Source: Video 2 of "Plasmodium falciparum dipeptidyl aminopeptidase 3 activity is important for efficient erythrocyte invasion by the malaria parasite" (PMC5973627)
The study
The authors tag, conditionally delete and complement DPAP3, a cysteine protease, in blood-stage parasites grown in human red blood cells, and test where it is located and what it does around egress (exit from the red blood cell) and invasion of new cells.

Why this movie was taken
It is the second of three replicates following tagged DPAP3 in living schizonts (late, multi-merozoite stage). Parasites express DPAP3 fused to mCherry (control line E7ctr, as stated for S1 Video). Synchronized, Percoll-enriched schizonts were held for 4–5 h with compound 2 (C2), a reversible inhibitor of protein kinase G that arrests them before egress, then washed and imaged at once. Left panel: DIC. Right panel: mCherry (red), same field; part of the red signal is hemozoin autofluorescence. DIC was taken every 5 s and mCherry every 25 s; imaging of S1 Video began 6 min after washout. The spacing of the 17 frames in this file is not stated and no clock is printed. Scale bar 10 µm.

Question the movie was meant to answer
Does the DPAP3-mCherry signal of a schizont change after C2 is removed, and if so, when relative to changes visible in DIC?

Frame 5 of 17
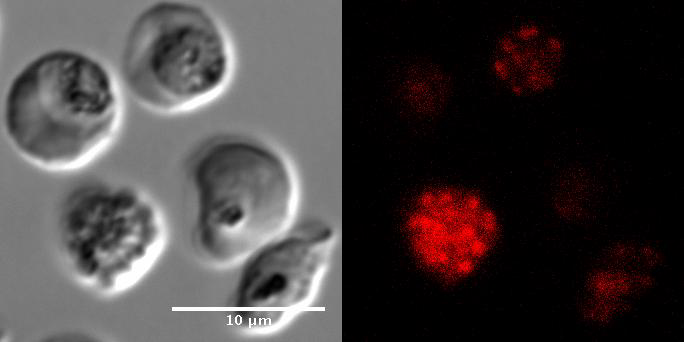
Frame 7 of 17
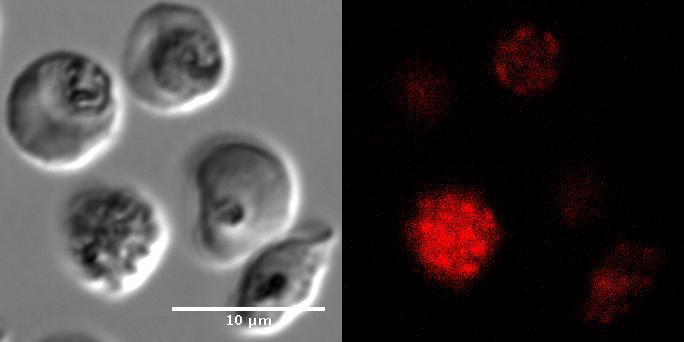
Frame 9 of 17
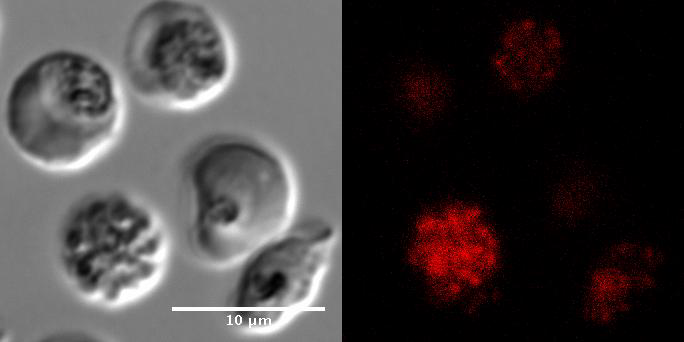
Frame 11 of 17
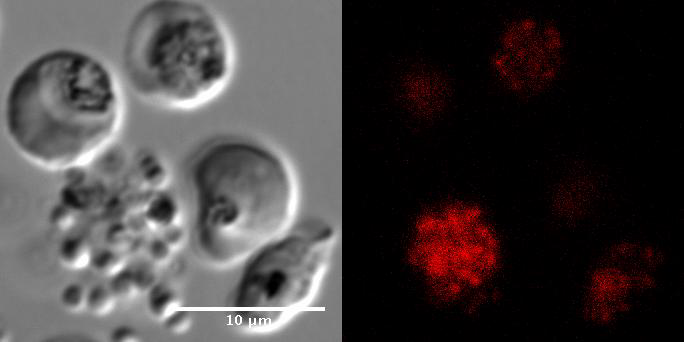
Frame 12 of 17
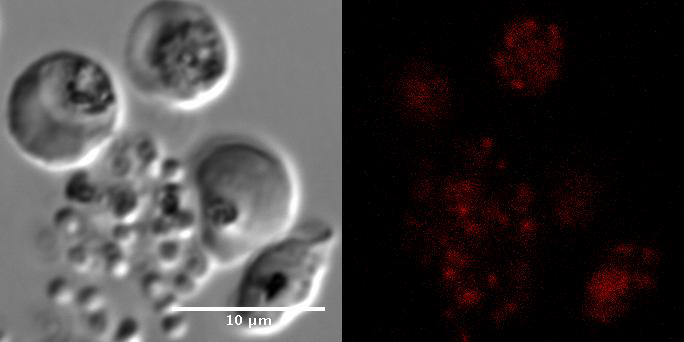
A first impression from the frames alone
DPAP3-mCherry falls in two steps, and the first, mainly of haze, coincides with loosening of still-confined merozoites. Seen: the schizont keeps a steady signal through frame 7. In the frame 9 image its merozoites are separated within a rounder outline and about a fifth of the signal is gone, more from the haze than from the patches. The larger loss spans rupture (frames 10-12), and the neighbours do not dim comparably. Established: vacuole membrane breakdown and red cell permeabilisation precede rupture in other work. Inference: a soluble pool may leak through a permeabilised host membrane before the cell opens, while a second pool stays in the merozoites. Cell movement, focus, or a small opening already present could also explain the first step.

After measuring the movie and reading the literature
Malaria schizont dims before its parasites scatter
In one malaria-infected red cell about a fifth of the tagged DPAP3 signal is gone in the image where the parasites inside have loosened, and most of the rest goes as the cell bursts; the source paper already reports the early loss.

Whether the first loss comes before the cell opens cannot be decided from this movie. It is one schizont and one red image, and the tests that would decide it (volume integration, a vacuole marker, a permeability probe, an inert reporter) are not in the data.

Late in its cycle the malaria parasite fills a red cell with daughter merozoites inside a vacuole. The vacuole breaks first and the merozoites loosen; then the red cell bursts. The question is whether the protease DPAP3 leaves before the burst.

The ripe schizont is steady for four red images, then reads 0.77, then 0.26; a box holding more of the scattered merozoites gives 0.79 and 0.39. Three neighbours barely change at the first step and one falls 9%. Saturation and focus do not explain it. So the two falls are real. That the first is mainly haze depends on the measure: in the cell core dim levels fall more than bright ones and texture is kept, but over the whole cell median and bright levels fall alike, and the rim hardly changes.

The red image shown in frames 9-11 is one exposure. Nearly all of it lies within the closed DIC outline of frame 9, yet its lower edge reaches about half a micrometre beyond, on the side where merozoites then emerge. It may have been taken as the cell opened.

Among 15 egress events in S4, one (c5) clearly falls, to about half, while its merozoites are loosened but clustered; one (c12) is suggestive; six show little or no loss in the last red image before rupture; two are ambiguous; five cannot be dated. S1 has no clean image in the interval. In S3 two of three reference cells fall as much as the egressing one.

The best explanation remains partial release at vacuole breakdown with leakage through a porated red cell. It leans on published work: E64-arrested schizonts release DPAP3 while keeping much of it, immunogold appears in the red-cell cytosol after vacuole rupture, and poration coincides with vacuole rupture. Solubility, exit and pores are inferred. The second fall mixes scattering and defocus with any release.

The nearest paper is the source itself, which reports a 40% fall after vacuole breakdown and before rupture, with a bleaching control, in Fig 2C. Nothing substantial is left as new.

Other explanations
1. Red image exposed as the cell was opening. For: red edge past the lower outline on the exit side and the same kind of mismatch in S4 c28. Against: nearly all signal is still within the outline; c5 loses signal well before rupture. About 40% as a main contributor; it can add to release.

2. Cell movement or focus. For: the cell shifts about 1 um, the top neighbour falls 9%, and S4 and S3 show field-wide changes. Against: other neighbours and DIC sharpness are steady. About 10% as sole cause.

3. Bleaching. No trend over images 1-7 and neighbours steady. Under 2%.

4. Optical change as merozoites separate, or mCherry dimming in a new environment. Untested; no inert reporter. About 10%.

5. For the second step: scattering, defocus and leaving the field. The wide box keeps 0.39 against 0.26 and background rises. Likely a large part.

The percentages overlap because 1 and release can act together.

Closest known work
Nearest: PMC5973627 (opened; the source). Same reporter and same drop, 40% on average against about 22% here. Left as new: nothing of substance; only single-cell time courses and a caution about sampling.
PMC5839547 (opened): DPAP3-HA released to supernatant at egress and incompletely secreted; no live timing.
PMC5500368 (opened): poration coincides with PVM rupture under E64; a possible leak route, no DPAP3.
PMC5612957 (opened): heparin enters through pores before rupture; entry, not exit.
PMC13183284 (opened): live exoneme exocytosis and PVM rupture; different cargo.

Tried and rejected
Bleaching, saturation and focus tested for frame 9. Fixed ROIs rejected for S4 cells that move; c5, c12 and c17 re-measured with tracking. Correlation of red with DIC in S1-S3 was too noisy to date single red images; only S4 gave a usable peak. c2 and c28 not counted as pre-rupture drops. A first reading of c12 as a clear repeat was lowered to suggestive because of its own scatter. A dwell-time dependence was dropped as untested.

